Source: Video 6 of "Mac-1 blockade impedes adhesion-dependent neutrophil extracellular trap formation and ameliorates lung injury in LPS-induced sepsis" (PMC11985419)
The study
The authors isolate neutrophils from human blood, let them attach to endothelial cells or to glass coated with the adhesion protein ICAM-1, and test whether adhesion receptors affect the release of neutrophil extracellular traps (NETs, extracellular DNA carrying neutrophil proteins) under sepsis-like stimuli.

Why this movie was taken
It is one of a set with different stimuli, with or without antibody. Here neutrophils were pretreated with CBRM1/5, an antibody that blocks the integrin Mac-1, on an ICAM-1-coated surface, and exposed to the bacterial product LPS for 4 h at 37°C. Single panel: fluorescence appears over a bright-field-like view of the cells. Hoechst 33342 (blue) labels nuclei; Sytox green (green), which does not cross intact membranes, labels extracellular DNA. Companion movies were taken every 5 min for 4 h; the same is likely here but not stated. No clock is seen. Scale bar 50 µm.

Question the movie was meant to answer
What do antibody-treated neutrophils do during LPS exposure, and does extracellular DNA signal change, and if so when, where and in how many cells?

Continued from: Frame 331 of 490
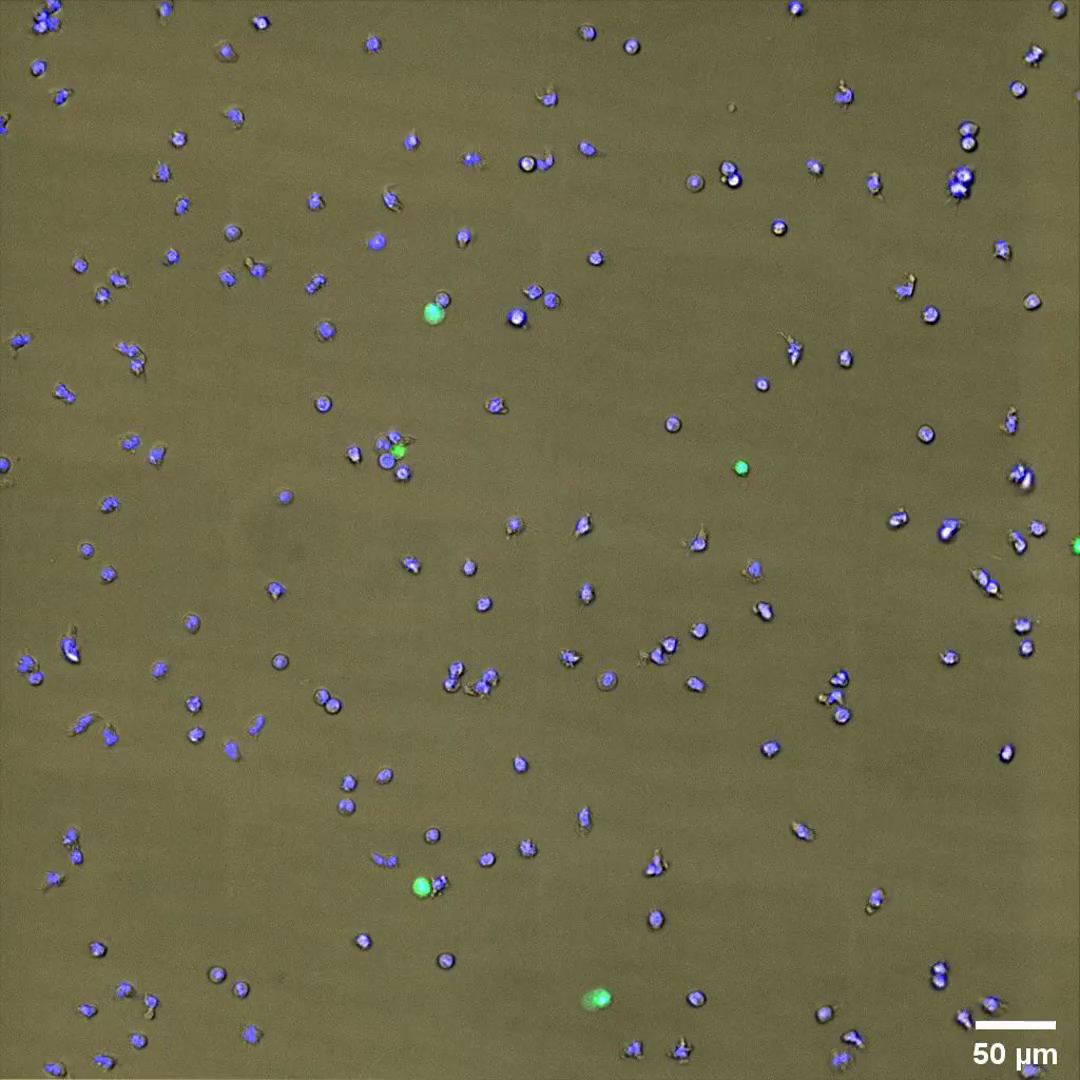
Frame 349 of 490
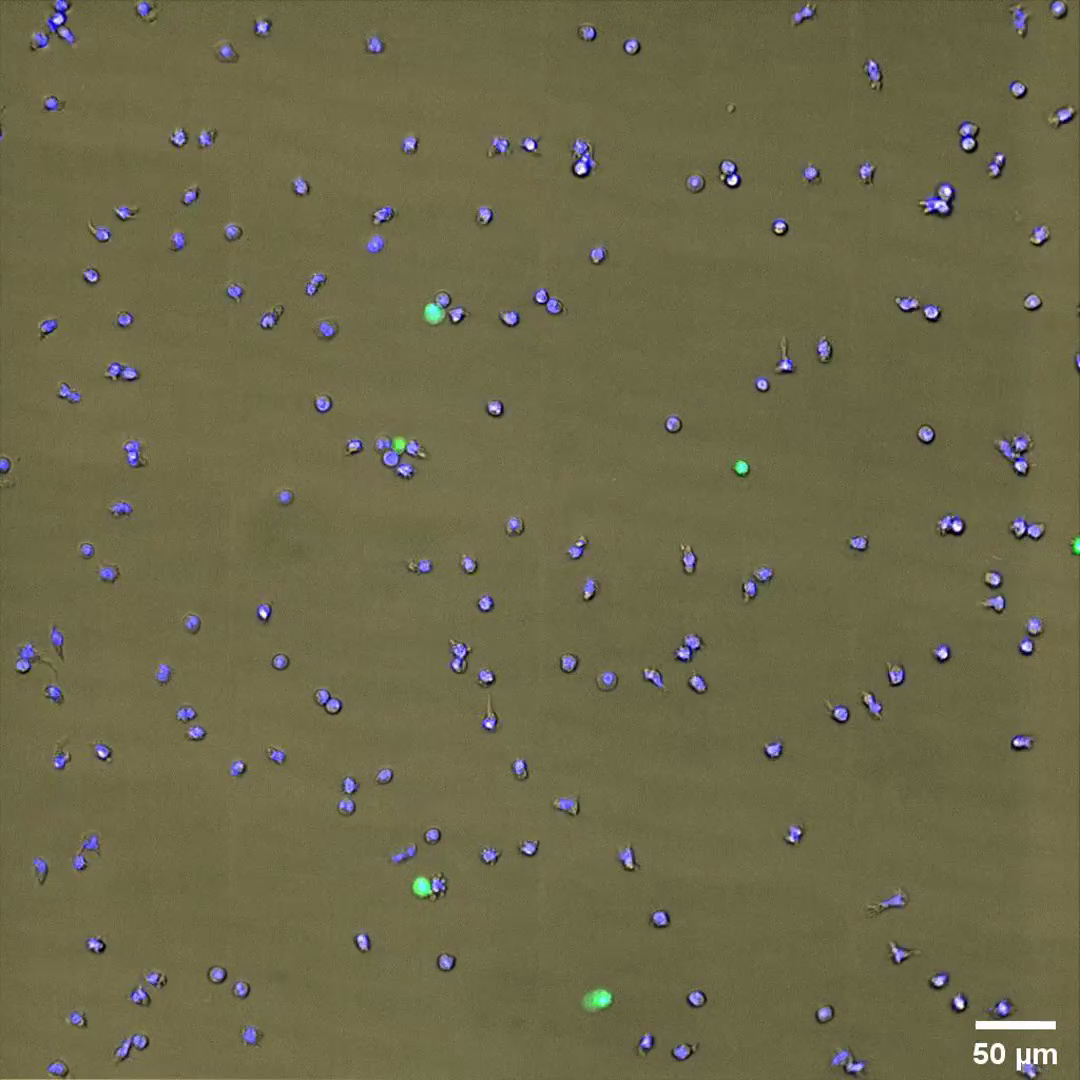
The sixth neutrophil's DNA signal is still spreading, slowly: at a likely 170 min the bright part of the lobe and core is about 14-15 µm long, up from about 13 µm, and its area has grown by roughly a tenth in this single step. The lobe is already as bright as the core, so this is probably some outward movement of chromatin, although further brightening could widen the edge a little. A small, gradual NET-like release and a ballooned, ruptured cell both remain plausible.

No seventh neutrophil has become permeable. At the former trio, the Sytox-positive body shifted by about 4 µm as its neighbours rearranged, again without smearing, while the broad, pale partner remains Sytox-negative. A crawler has newly arrived beside the third dying cell, and another, ruffled all round, still sits against the larger round corpse, but neither has visibly engulfed it.

Intact neutrophils moved and regrouped within this likely 5 min step. One right of centre now has a broad front and a straight Sytox-negative tail about 20 µm long, consistent with forward pull against a stuck rear. Adhesion and traction therefore still work late in LPS exposure under CBRM1/5.

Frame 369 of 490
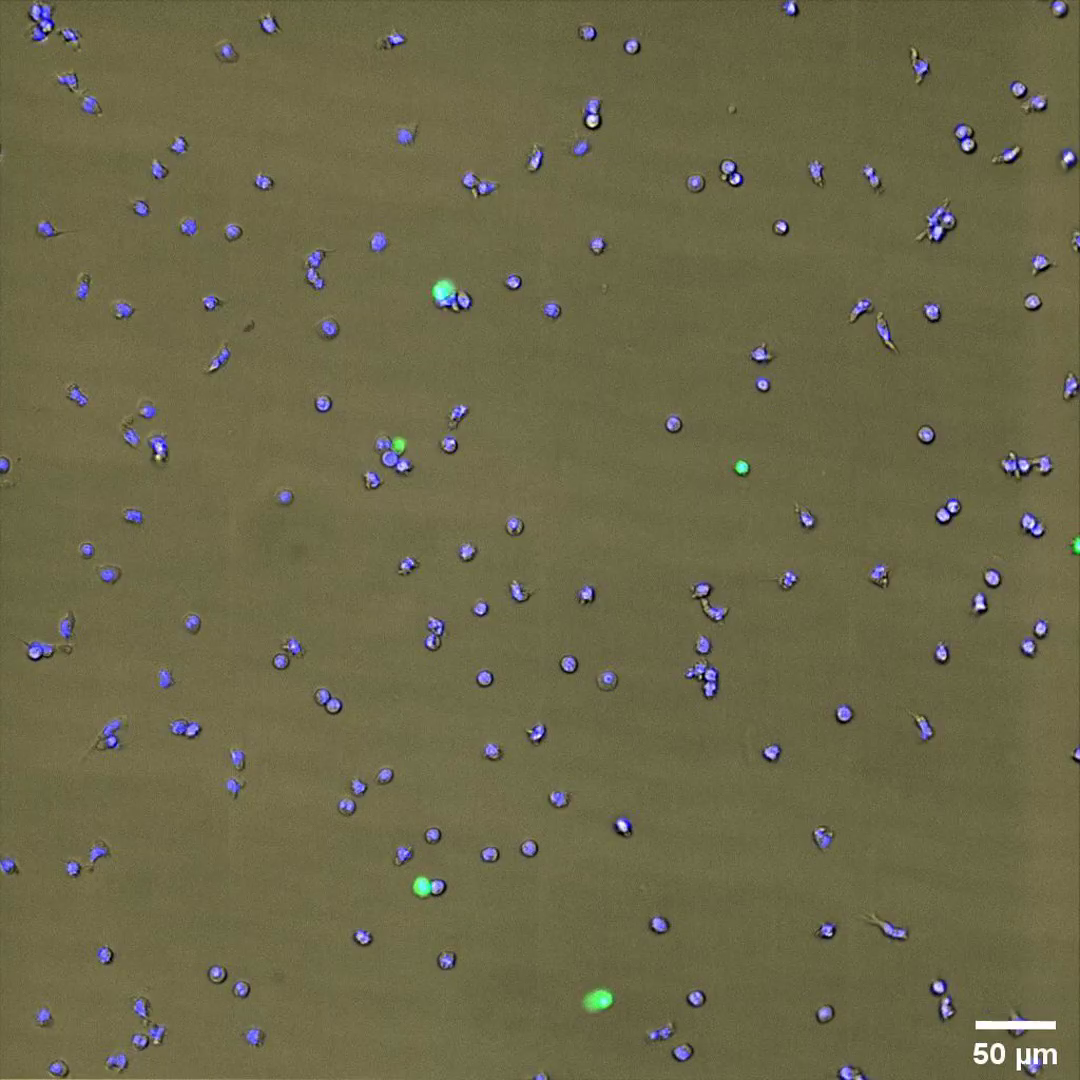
Membrane failure remains rare: at a likely 180 min no seventh neutrophil has become Sytox-positive. The third dying cell is the one that changed most. It held still for one likely 5 min update, then moved about 15 µm in the next, ending with two intact neighbours pressed against its other side. Its broad Sytox-positive body stayed smooth and round without trailing DNA, so crawling neighbours probably pushed or towed a swollen but cohesive corpse. That argues against a sticky, open NET and suggests it is weakly attached to ICAM-1.

The sixth cell's lobe and core have widened further, to about 17 µm at their bright part, so its DNA is still loosening gradually while remaining one smooth mass. The neighbour against the larger round corpse has drawn in its ruffles, rounded up and stayed put, but no engulfment is visible.

Intact cells keep turning over adhesions. The straight tail noted last time is gone, probably retracted after rear release, while two other cells in the upper right have stretched out. Several cells have gathered tightly right of centre without any Sytox signal, again showing that clustering needs no DNA release.

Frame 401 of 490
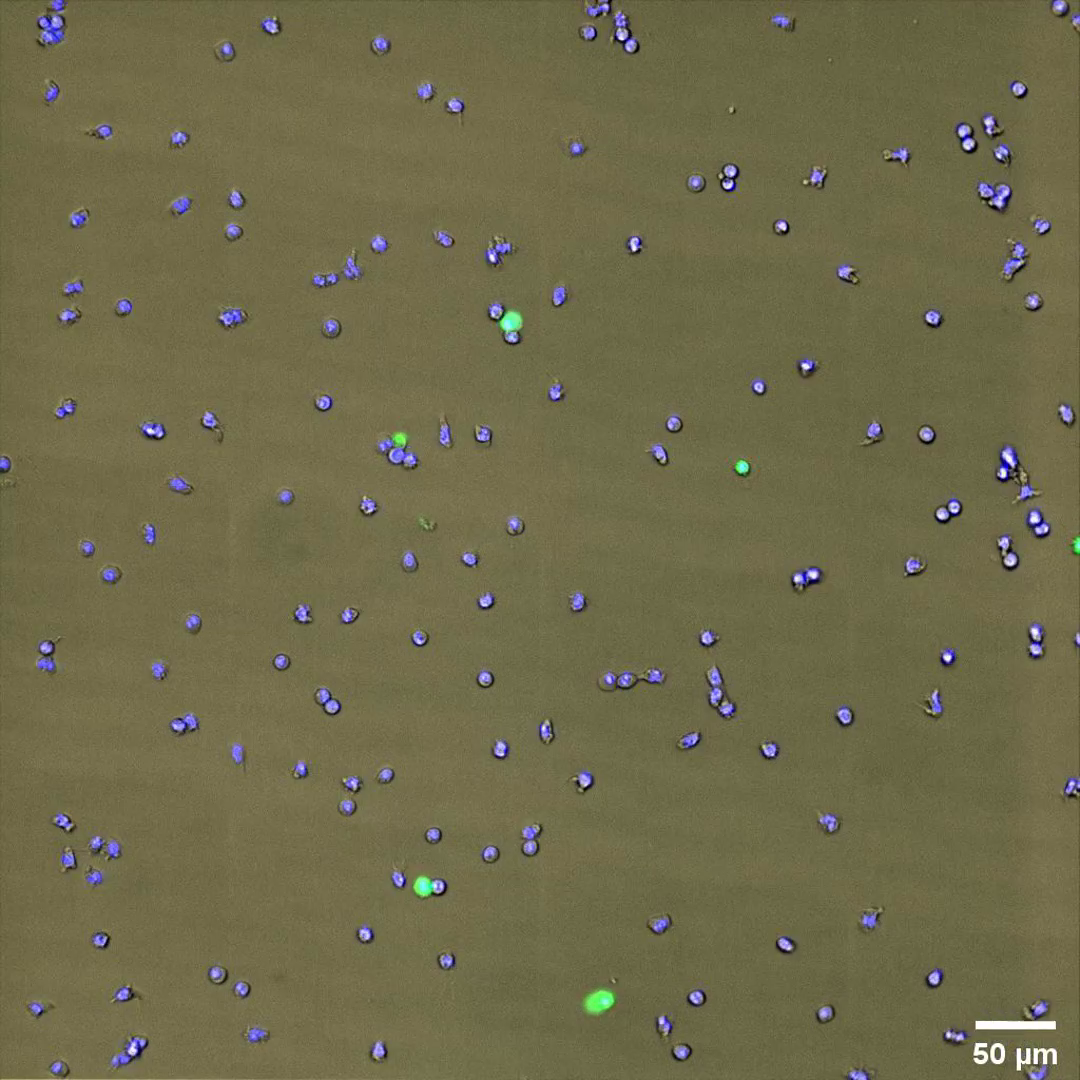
Crawling neutrophils are now carrying the third dying cell across the ICAM-1 surface. Between a likely 180 and 200 min it moved in every update, roughly 9 to 23 µm each, and changed direction while intact cells pressed on different sides. The smooth, round Sytox-positive body left no visible DNA trail. Pushing or towing therefore explains this better than self-propulsion, and its contents still behave as a cohesive mass; no engulfment is visible.

The sixth cell's DNA keeps expanding, more slowly now, to about 19 µm long, and Sytox fills lobe and core evenly. It is still a single smooth oval. The other corpses differ: DNA in the first has widened from about 8 µm early on to nearly 12 µm within the cell outline, while the trio member's has contracted from about 11 to 8 µm. No seventh nucleus is clearly positive.

A small, ragged fragment with a faint Sytox-like tint but no clear Hoechst has appeared below the former trio and stayed there. Shed membrane or cell debris seems likelier than a NET.

More intact cells are parking: nearly four in ten stay within 2.5 µm per update. Even so, a crawler drew out a tail of roughly 35 µm that was gone by the next update, so rear adhesions still release quickly under CBRM1/5.

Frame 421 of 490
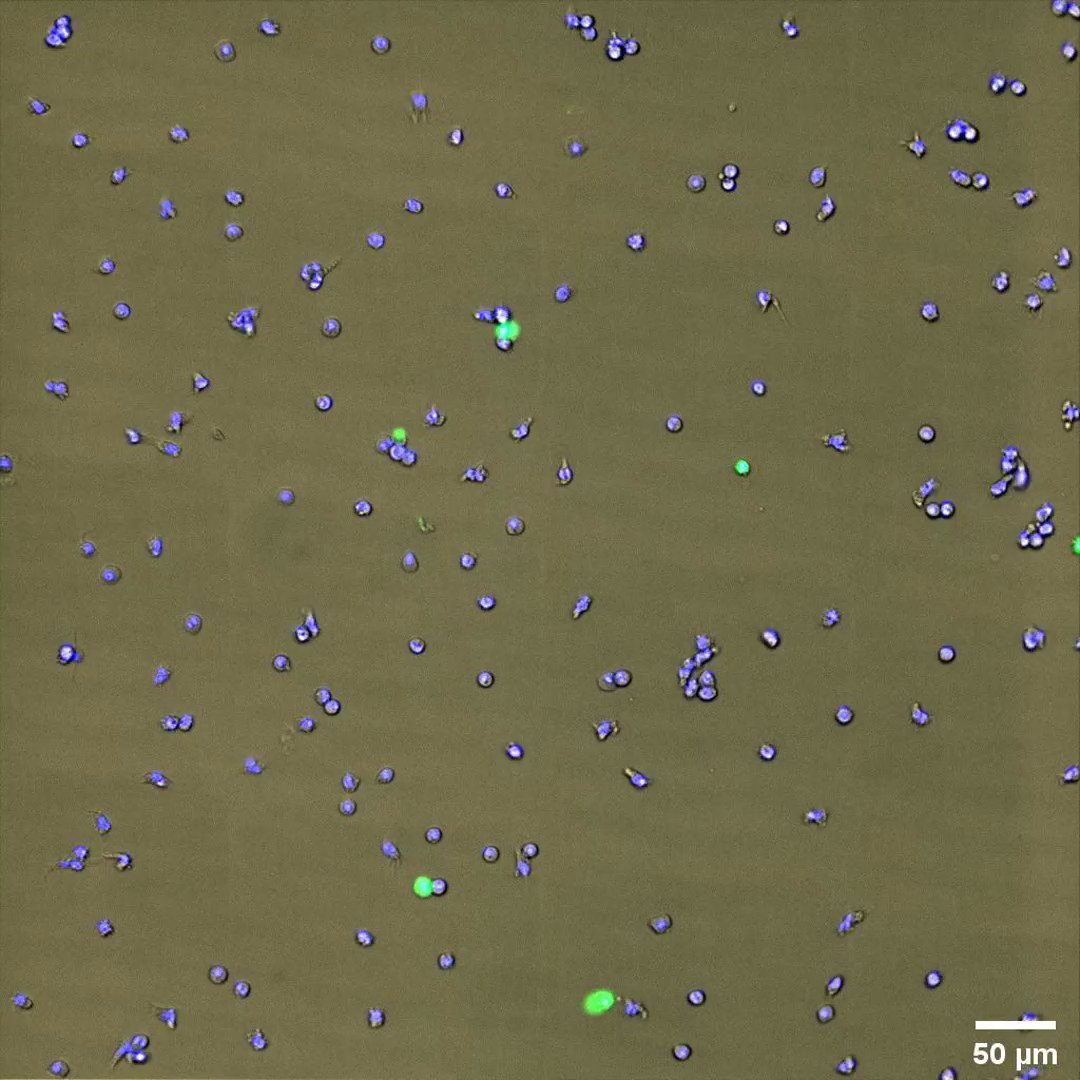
The neutrophils are still crawling and adhering without further membrane loss, with the Sytox-positive count at six by a likely 210 min. Right of centre and low in the field, three grouped cells became about seven over two likely 5 min updates. None is Sytox-positive and no dead cell lies nearby, so DNA release is not needed to recruit them. The stepwise growth could reflect weak local signalling, but chance meetings remain possible.

The third dying cell was again moved about 14 µm, then about 12 µm largely back, as intact cells pressed around it. It stays round and cohesive. The sixth cell's DNA has almost stopped expanding, at about 20 µm long. A crawler has come within a few micrometres of its core end, without yet touching it.

On the left, a small Hoechst-negative remnant lies where a crawling cell's tail had been and stayed there after the cell left. The stuck rear probably tore off membrane, which supports a shed-membrane origin for the fragment below the former trio.

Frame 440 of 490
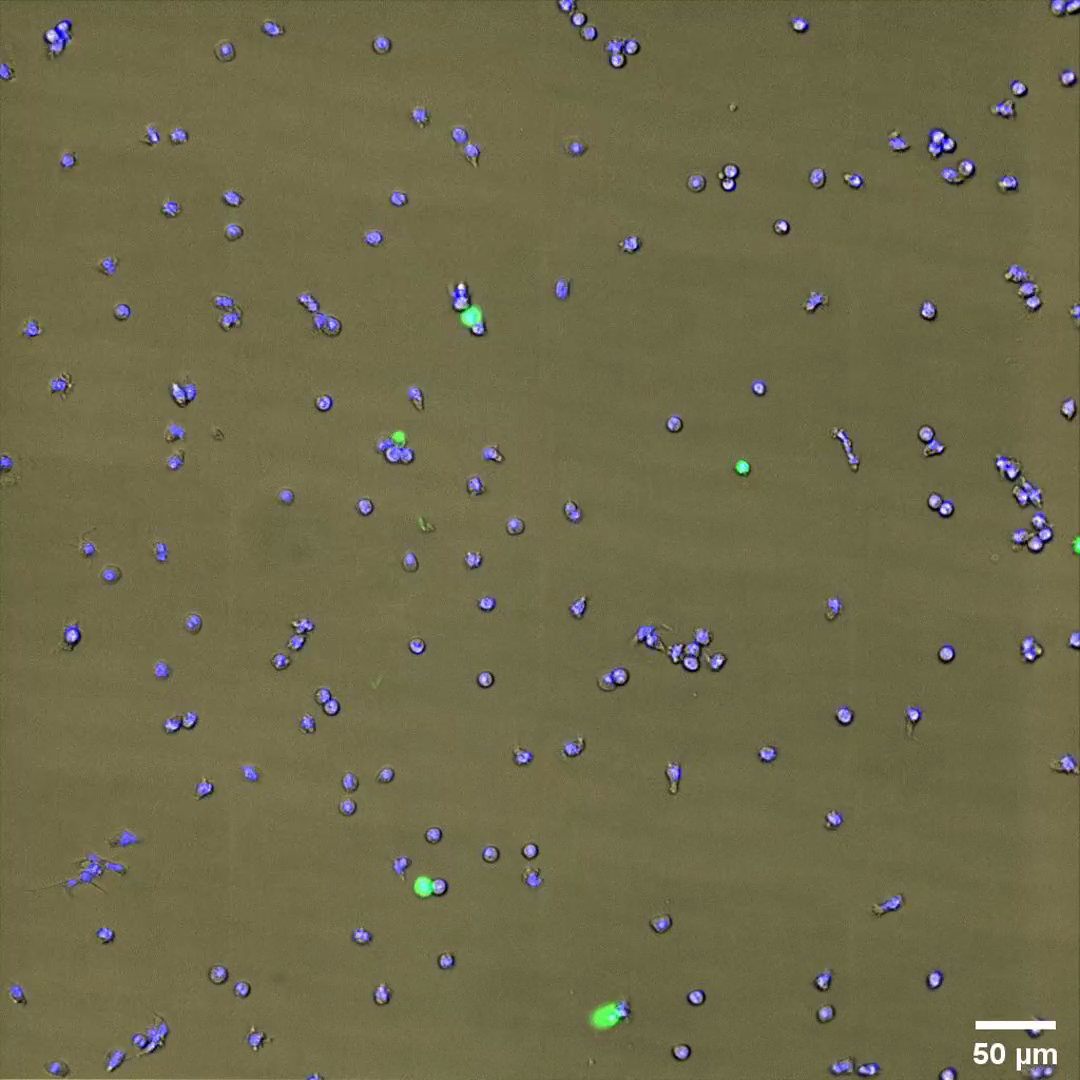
Intact neutrophils are now displacing even the sixth cell's DNA. At a likely 215 min, the crawler that had approached is pressed against its core end, and the Sytox-positive mass has shifted about 10 µm, its first clear movement. It stays in one piece, slightly tapered toward the visitor, with no strands drawn out. The chromatin is therefore cohesive and weakly anchored to ICAM-1. A ruptured, swollen cell fits that well, but a compact NET still held together by cell remains would also move this way.

The third dying cell travelled farther, about 25 µm in one likely 5 min step, with intact cells still on both sides and no DNA trail.

The group of about seven right of centre has opened into a loose chain, so its growth was not sustained swarming. Elsewhere a cell has stretched to about 30 µm, and a faint Hoechst-negative streak has appeared, probably shed membrane. No seventh neutrophil is Sytox-positive, so membrane failure remains rare while adhesion and traction persist.

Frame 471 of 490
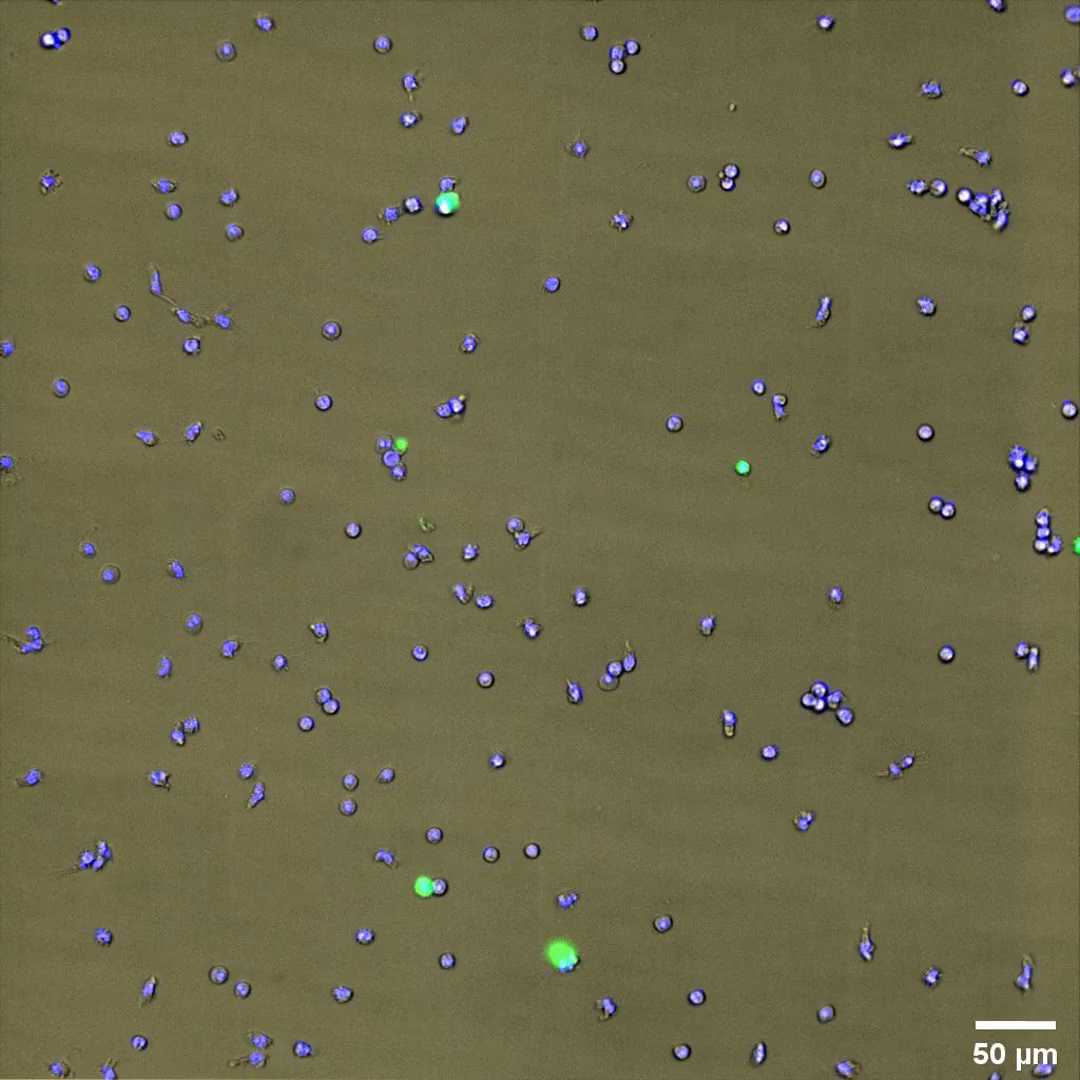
Crawling neutrophils are now hauling the sixth cell's DNA across the ICAM-1 surface. By a likely 235 min, the Sytox-positive mass has moved in all four updates, roughly 12 to 29 µm each, while an intact cell stayed pressed against it on changing sides. In the first step that cell ended on the leading side, suggesting towing as well as pushing. The mass rounded up, looked somewhat larger and left no visible strands. It is therefore cohesive and not anchored to the surface, which suits a ruptured, swollen cell but does not rule out a compact NET.

The third dying cell covered about 38 and then 29 µm before slowing, also without a DNA trail.

Such transport is not specific to dead cells. From the loose chain right of centre, about four Sytox-negative cells, most of them rounded, travelled together for over 80 µm, usually with a protrusive cell at the edge, and met a stationary round neighbour. Cell–cell adhesion and a few strong crawlers probably drive this.

No seventh nucleus is Sytox-positive, so membrane failure stays rare late in LPS exposure. More than four in ten cells now barely move per update, so motility is increasingly left to a shrinking share of the population.

